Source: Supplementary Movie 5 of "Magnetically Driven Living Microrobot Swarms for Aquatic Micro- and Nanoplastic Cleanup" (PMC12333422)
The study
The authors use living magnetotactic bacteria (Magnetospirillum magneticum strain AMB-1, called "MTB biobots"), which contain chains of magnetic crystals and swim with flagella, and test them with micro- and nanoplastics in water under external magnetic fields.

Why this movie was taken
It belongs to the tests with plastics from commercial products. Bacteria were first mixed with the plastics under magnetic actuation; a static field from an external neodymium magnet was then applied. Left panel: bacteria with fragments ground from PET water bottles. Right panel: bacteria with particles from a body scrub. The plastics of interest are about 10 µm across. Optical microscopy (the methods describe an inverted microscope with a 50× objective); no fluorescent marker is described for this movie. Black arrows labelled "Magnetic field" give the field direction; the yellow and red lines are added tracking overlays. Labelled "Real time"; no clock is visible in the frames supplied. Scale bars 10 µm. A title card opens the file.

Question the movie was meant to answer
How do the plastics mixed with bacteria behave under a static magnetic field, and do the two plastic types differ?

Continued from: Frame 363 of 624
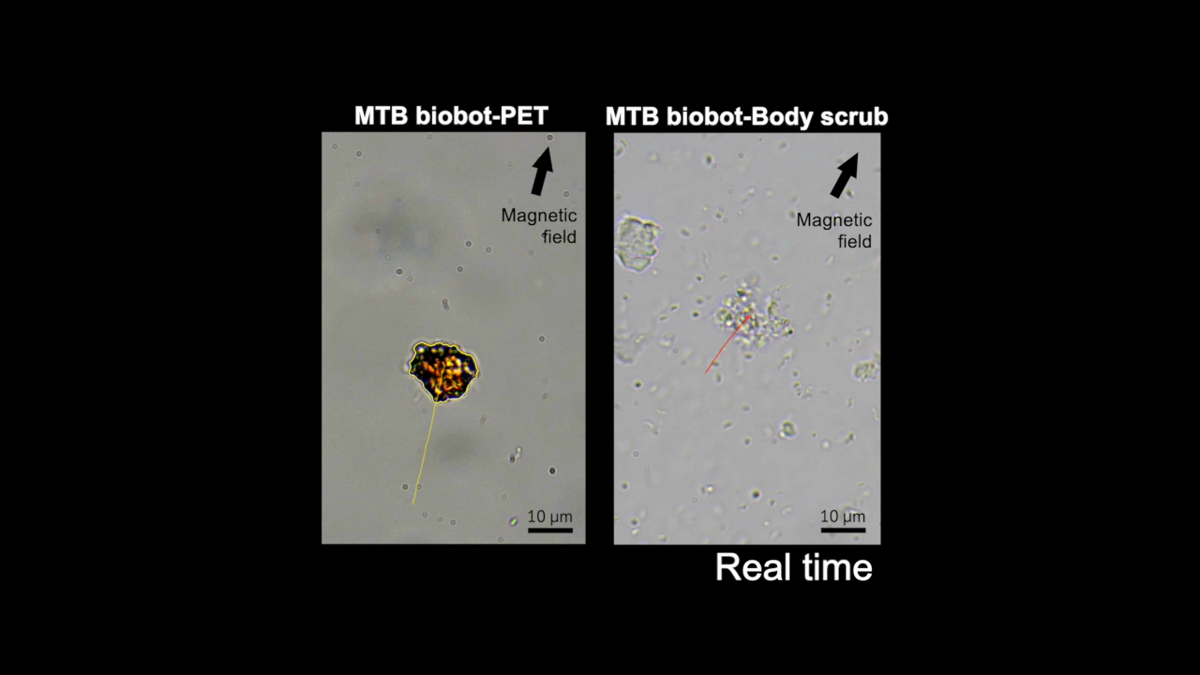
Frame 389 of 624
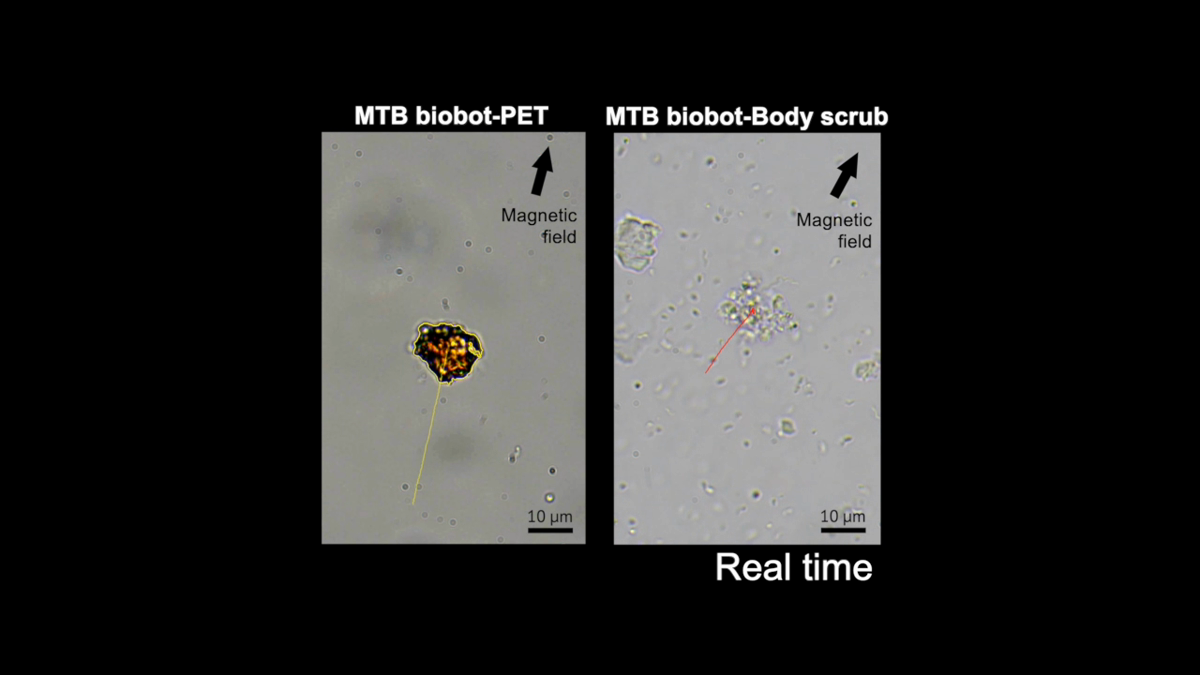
The bacteria-laden PET is still hauled by a nearly constant net force, covering about 4.5 µm along its field (5–6 µm/s at an assumed 30 frames per second) with no turning. As its trailing tip clears a small speck, that speck is left in place, so the fragment passed over or under it without dragging it. The new notch in its outline lies on a bright patch and its body is unchanged, so this is probably another tracing error rather than material lost.

The scrub cluster moves nearly 2 µm, close to its field direction, with its grains together, so weak binding still suffices at this lower speed.

The small bright body near the PET now travels about 10 µm in uneven steps, roughly 40° off the field, changing from tilted to round. Its along-field component exceeds the PET's, so it is weaker evidence against flow than I suggested. It could be a poorly aligned swimmer, or a tumbling particle carried at another depth.

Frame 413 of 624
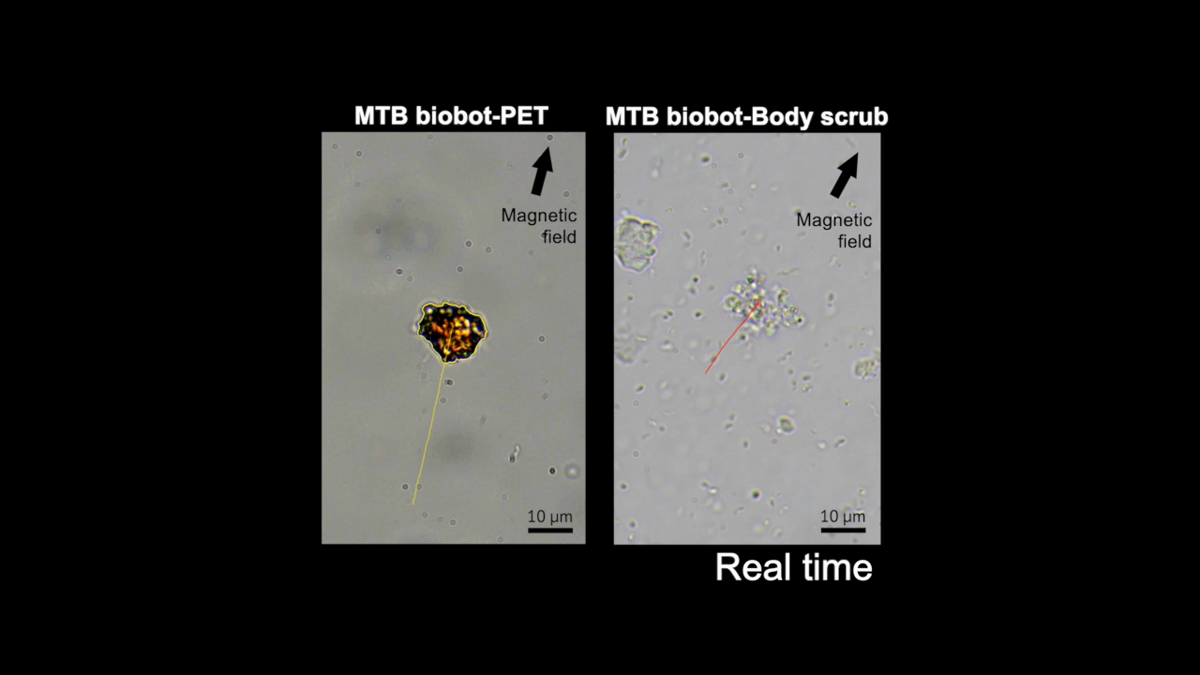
The bacteria-laden PET is still carried by a steady net force, advancing about 4.5 µm along its field (5-6 µm/s at an assumed 30 frames per second) without turning. A dark double speck emerges from its trailing tip and stays put. At this speed the fragment needs about 2.6 s to travel its own length, roughly the time since its leading edge met a speck, so this is probably the same object passed at another depth rather than cells shed from the cargo. Another speck ahead is now being covered without slowing it. The outline notch has closed over an unchanged body, supporting a tracing error.

The scrub cluster moves nearly 2 µm, again about 9° off its field, and remains bound together.

The small bright body travels about 8 µm, 20-25° off the field, pausing midway while PET keeps moving, and defocuses into a fading ring. Steady flow at one depth should not halt it, and Brownian motion is too small for such a move, so a weakly aligned swimmer or a passive particle passing between layers of different speed remain possible.

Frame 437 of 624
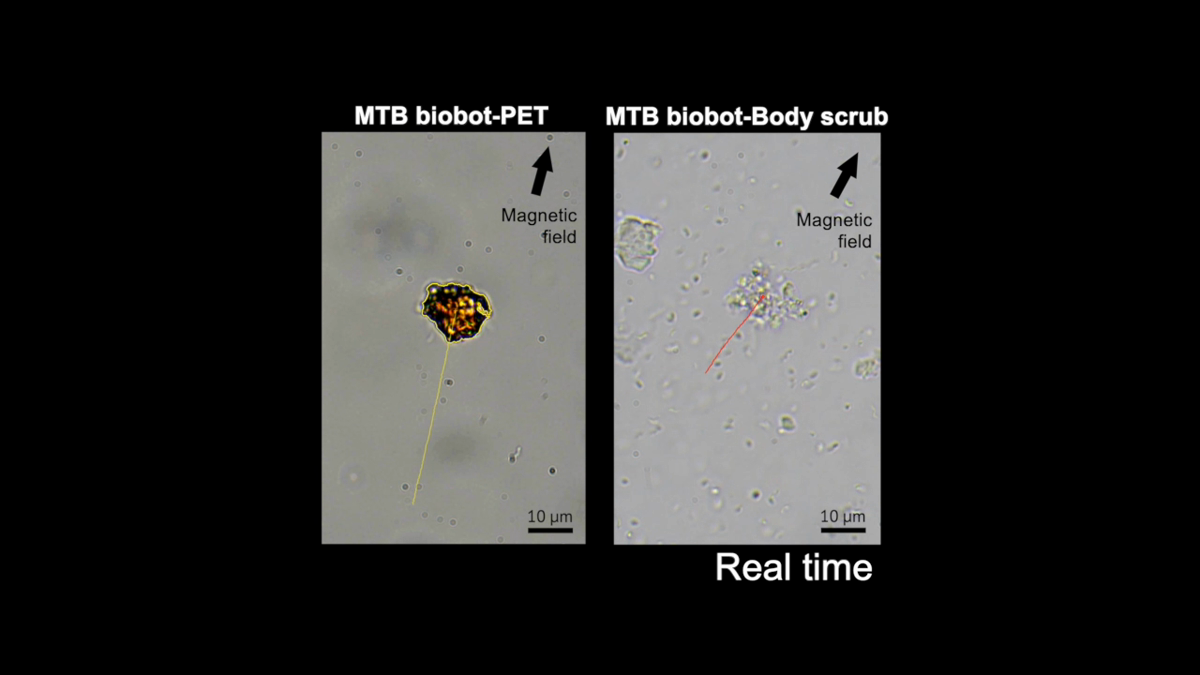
The bacteria-laden PET stays under a nearly constant net force, advancing about 4.5-5 µm along its field (near 6 µm/s at an assumed 30 frames per second) without turning. Its whole path, now about 46 µm, deviates from the field by only a few degrees. Thermal rotation should turn a 15 µm body by only about 5° in this time, so its steady heading need not mean magnetic locking; it argues mainly against unbalanced flagellar thrust. The slender body off its trailing flank still keeps pace, and the notch returns over an unchanged bright patch, again a tracing error.

The scrub cluster advances about 2 µm, nearly 10° off its field, and stays together. The wavy body at its leading flank is still there, fainter and again about 10 µm long in view. It has kept its station since the cluster reached it, while changing in apparent length and angle. That fits a loosely tethered spiral cell or short chain tilting in and out of focus better than a series of passers-by, although being pushed ahead would also keep it in place. Around it, free bodies still run mostly against the field. The defocused body below the PET fades from view.

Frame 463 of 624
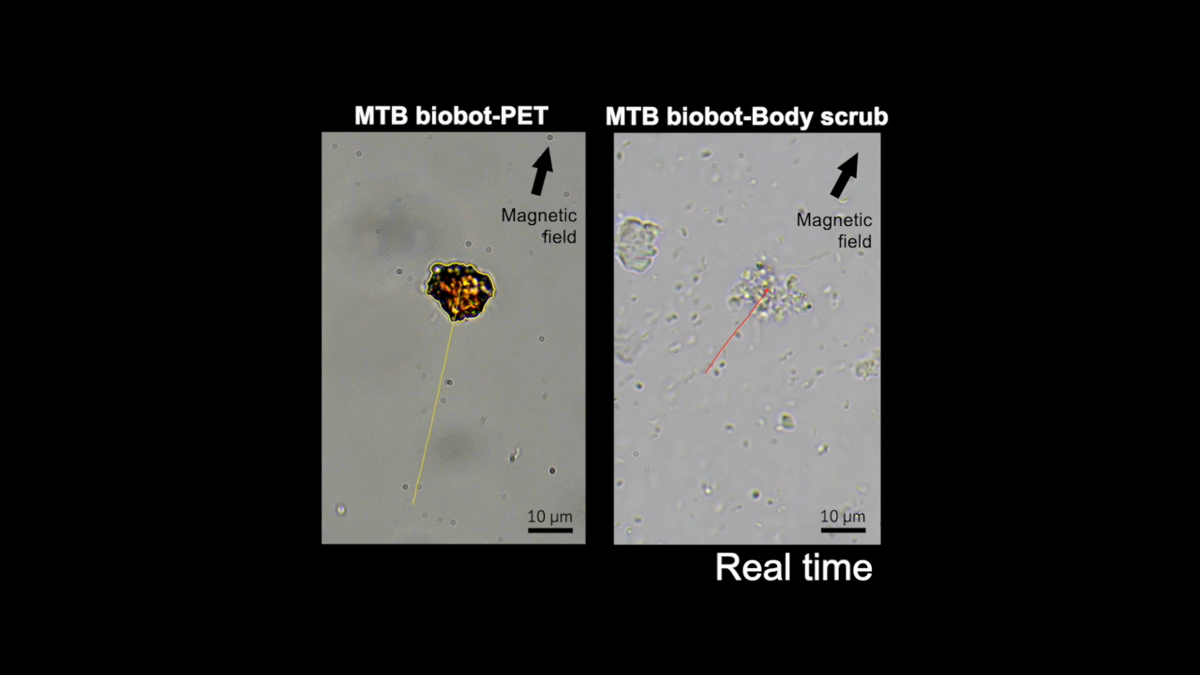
The bacteria-laden PET is still under a steady net force, advancing about 5 µm along its field (5-6 µm/s at an assumed 30 frames per second) without turning. It covers a stationary speck without slowing, and the outline notch closes again over an unchanged body.

The scrub cluster advances nearly 2 µm but stops looking fully intact. A roundish grain about 3 µm across works out from beneath its trailing flank and falls behind, creeping along the field at under 1 µm/s while the cluster makes about 2 µm/s. It may be losing its hold, or be a slower particle the cluster had overlapped. The wavy body keeps its place at the leading flank, favouring a tether.

Behind the PET, a faint round body sharpens into focus while moving about 7 µm almost exactly against the field, slowly at first and then faster. One shared flow cannot carry the two in opposite directions, though a return flow at another depth could, as the one-way stream in the scrub sample suggests. From other work, AMB-1 swims both ways along field lines (PMC3861366), so this may be an aligned cell swimming backward, but its round image does not identify it.

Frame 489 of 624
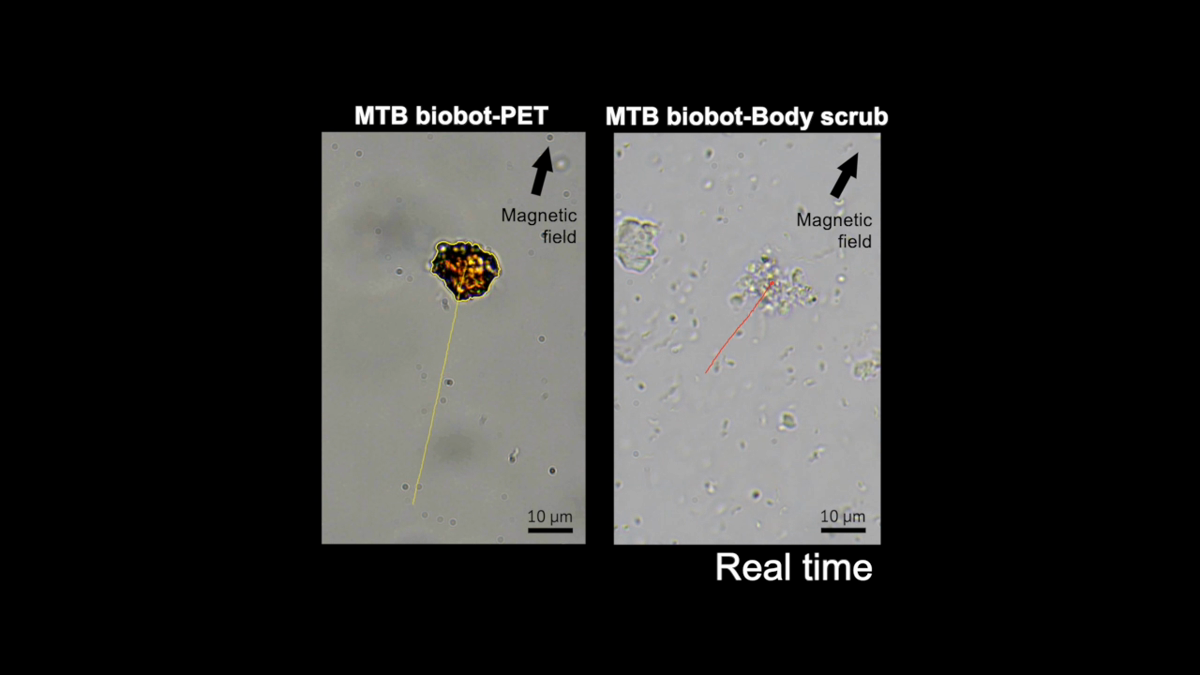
The bacteria-laden PET still feels a steady net force, advancing about 5 µm along its field (5-6 µm/s at an assumed 30 frames per second) without turning. A dark, slightly elongated double speck emerges at its trailing tip and stays behind. I considered a shed cell, but one fragment-length earlier PET covered a stationary speck ahead, so this is probably that object reappearing.

The scrub cluster moves about 2 µm, slightly sideways to its field, and its lagging grain now sits apart behind it. The grain still creeps along the field, so it too may feel a magnetic or bacterial force, only weaker or with more drag near the glass. The rest of the cluster holds. The wavy body at the leading flank is fainter but still in place.

The round body behind PET leaves the view almost exactly against the field, now at roughly 15-18 µm/s, faster than in the last interval. Its speed, direction and acceleration fit an aligned swimmer, though its identity remains unproven and a local flow could contribute. Another round body enters ahead of PET, moving about 6 µm in half a second, some 35-40° off the anti-field direction while defocusing. Such differing paths do not suggest one shared flow.

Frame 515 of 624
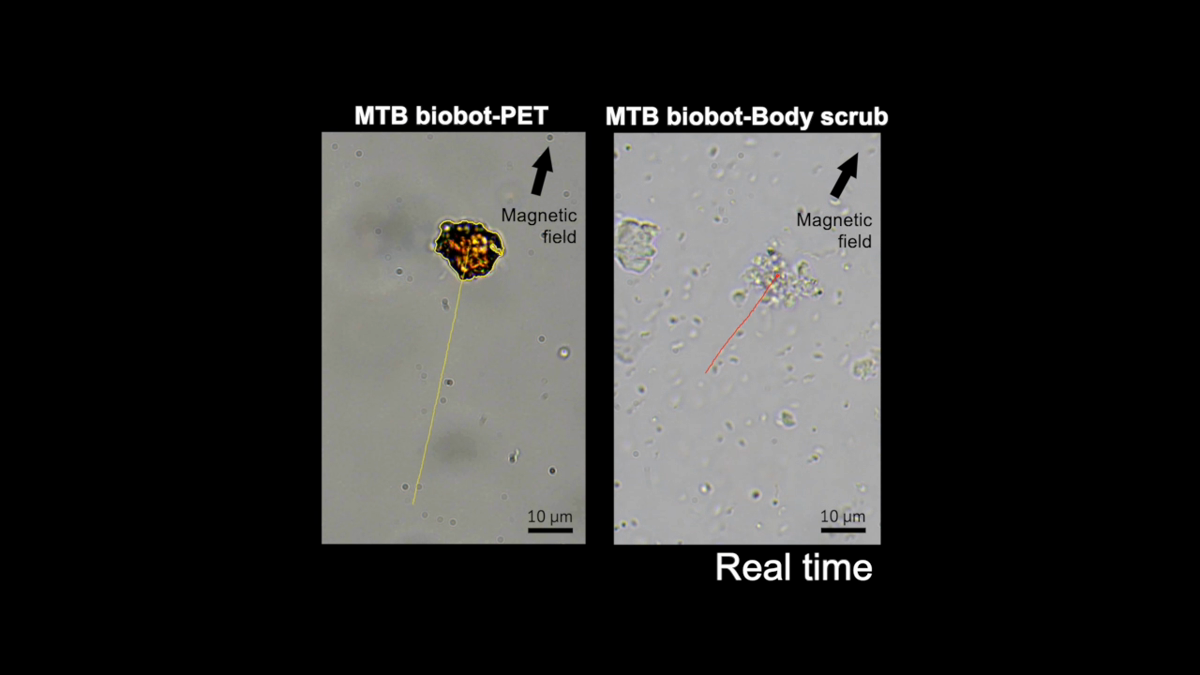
The bacteria-laden PET remains under a steady net force, advancing nearly 5 µm along its field (5-6 µm/s at an assumed 30 frames per second) without turning. The double speck behind it stays put, supporting a fixed object rather than a cell shed from the cargo.

A new in-focus round body enters beside the PET's path and moves nearly 6 µm, about 40° off the anti-field direction, pausing partway. The defocused body ahead of PET follows a nearly parallel course, about twice as fast, while fading. This shared direction weakens the case that the free bodies argue against a common flow; a return flow varying with depth could carry both, and the many free bodies streaming against the field in the scrub sample make that more likely. The pause fits steady flow less well, and poorly aligned swimmers remain possible. Neither round image identifies a cell.

The scrub cluster advances about 2 µm, slightly sideways to its field, and the gap to the grain it left behind widens. The slower transport therefore persists, although attachment number, drag and local flow cannot be separated here.

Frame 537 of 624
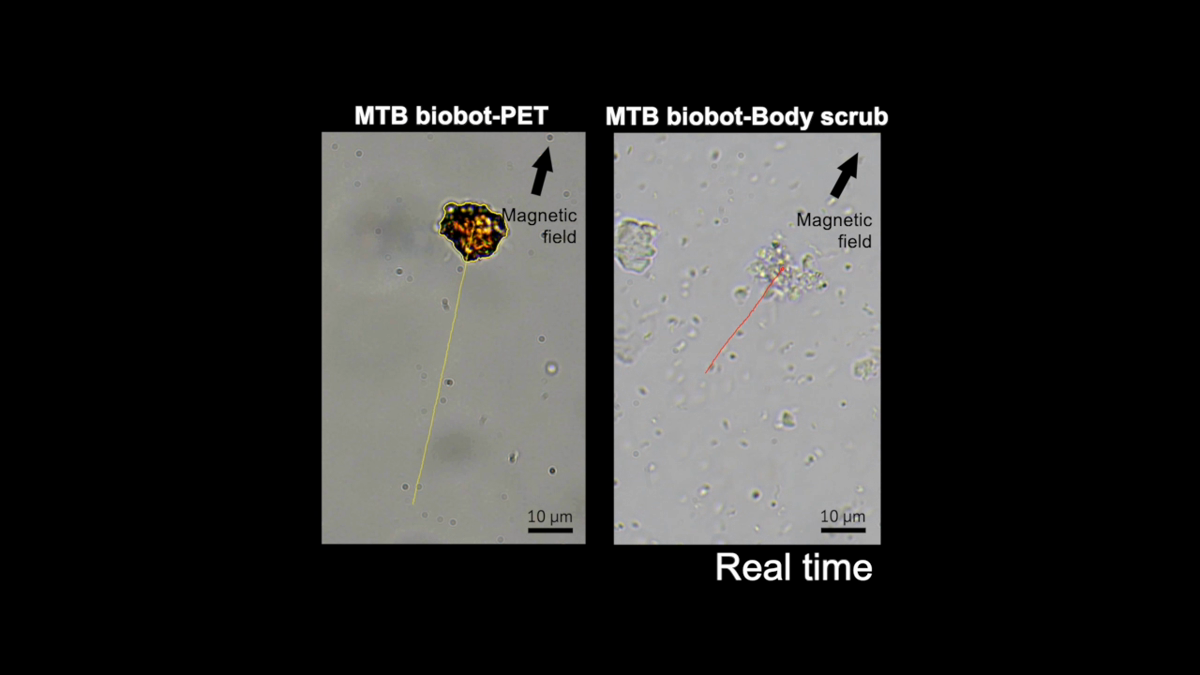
The bacteria-laden PET still moves under a steady net force, advancing about 4.5 µm along its field (near 6 µm/s at an assumed 30 frames per second) without turning. Its outline notch closes over an unchanged body, again a tracing error. The scrub cluster covers nearly 2 µm within 10° of its field, leaving its lost grain farther behind but shedding nothing else visibly. Since movement began, PET has gone about 65 µm and the scrub about 26 µm, so the scrub has held roughly 40% of the PET's pace.

The free round body behind the PET is more informative. It travels about 4.5 µm: first some 40° off the anti-field direction, then hardly at all for about a quarter second while PET continues, and finally almost directly against the field while slightly defocusing. A pause followed by a turn toward the field axis would fit a magnetosome-bearing cell slowing and realigning as it swims backward. However, magnetic alignment normally takes only a fraction of a second, so its long off-axis course implies weak torque, or a passive particle changing depth in uneven flow.

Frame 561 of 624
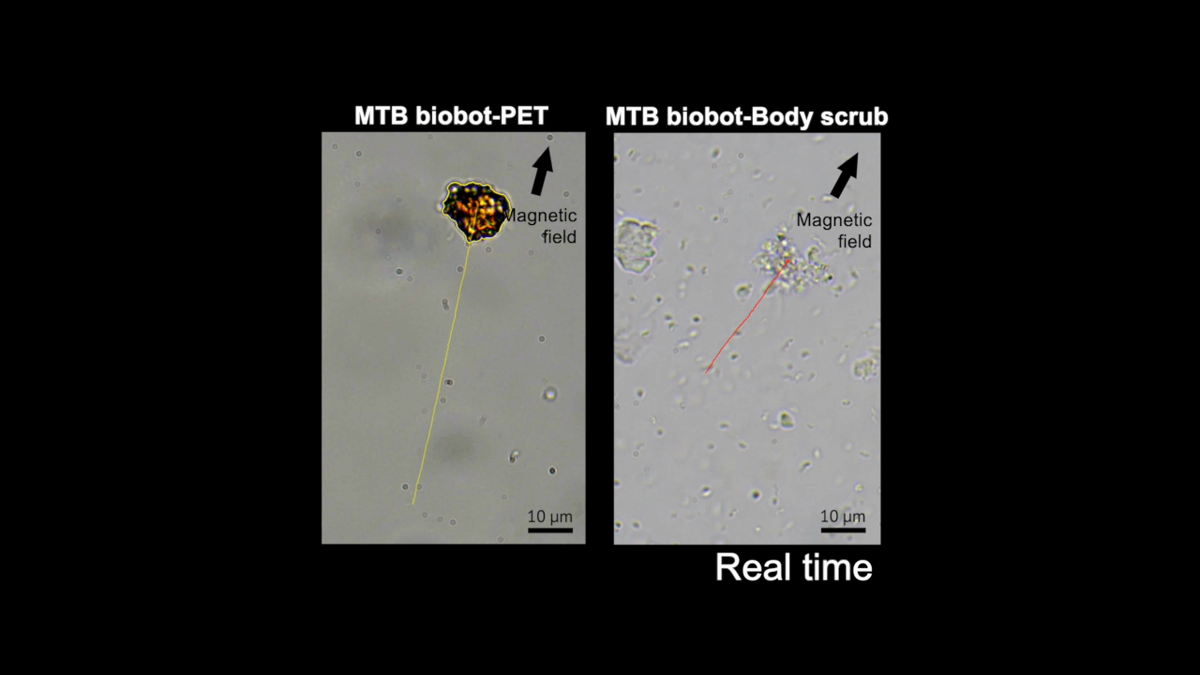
The bacteria-laden PET remains under the same steady net force, advancing about 4.5 µm along its field (5-6 µm/s at an assumed 30 frames per second) without turning. The scrub cluster moves about 2 µm, again slightly sideways to its field, so the speed difference persists. The wavy body now lies curled close against its leading flank and still travels with it, which strengthens the reading of a tethered or entrained cell.

The free round body behind PET no longer stops. It travels about 5.5 µm at an average of 7 µm/s, slowing briefly on the way, within about 10-20° of directly against the field. This course would fit a bacterium held on the field axis and swimming backward, but a nearly straight path is also what a passive particle in return flow would show, so it favours neither. PET is unlikely to be driving it: the body is some 40 µm away and moves faster than PET, whereas fluid disturbed by the fragment should move much more slowly at that distance. It therefore needs its own propulsion or a separate background flow.

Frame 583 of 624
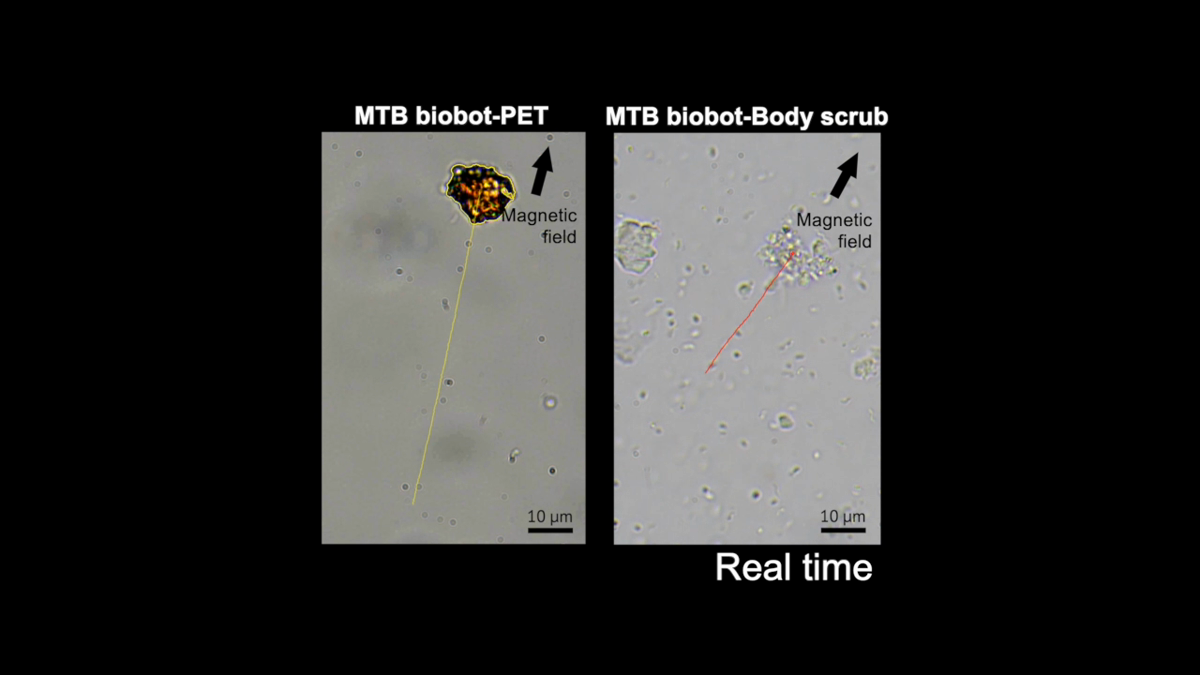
The bacteria-laden PET is still carried by a steady net force, advancing over 4 µm along its field (near 6 µm/s at an assumed 30 frames per second) without turning, and it uncovers another speck that stays put. The outline notch reopens over an unchanged body, again a tracing error. The scrub cluster moves about 2 µm, within several degrees of its field, but a second roundish body at its trailing edge, which had kept pace until now, nearly stops near the end of the interval and begins to trail. Loosely bound grains are evidently lost from the rear, where drag would leave weakly held pieces behind.

The free round body behind PET changes behaviour. It continues against the field for nearly 3 µm at about 7 µm/s, then stops and edges back by up to a micrometre, while PET never slows. My last note said its motion favoured neither swimming nor return flow; this halt now tips modestly toward a swimmer, since steady flow should not stop it, and pausing or reversing flagella could. The small backward step is near Brownian size, so it does not establish a reversal, and unsteady flow or brief contact with the glass remain possible.

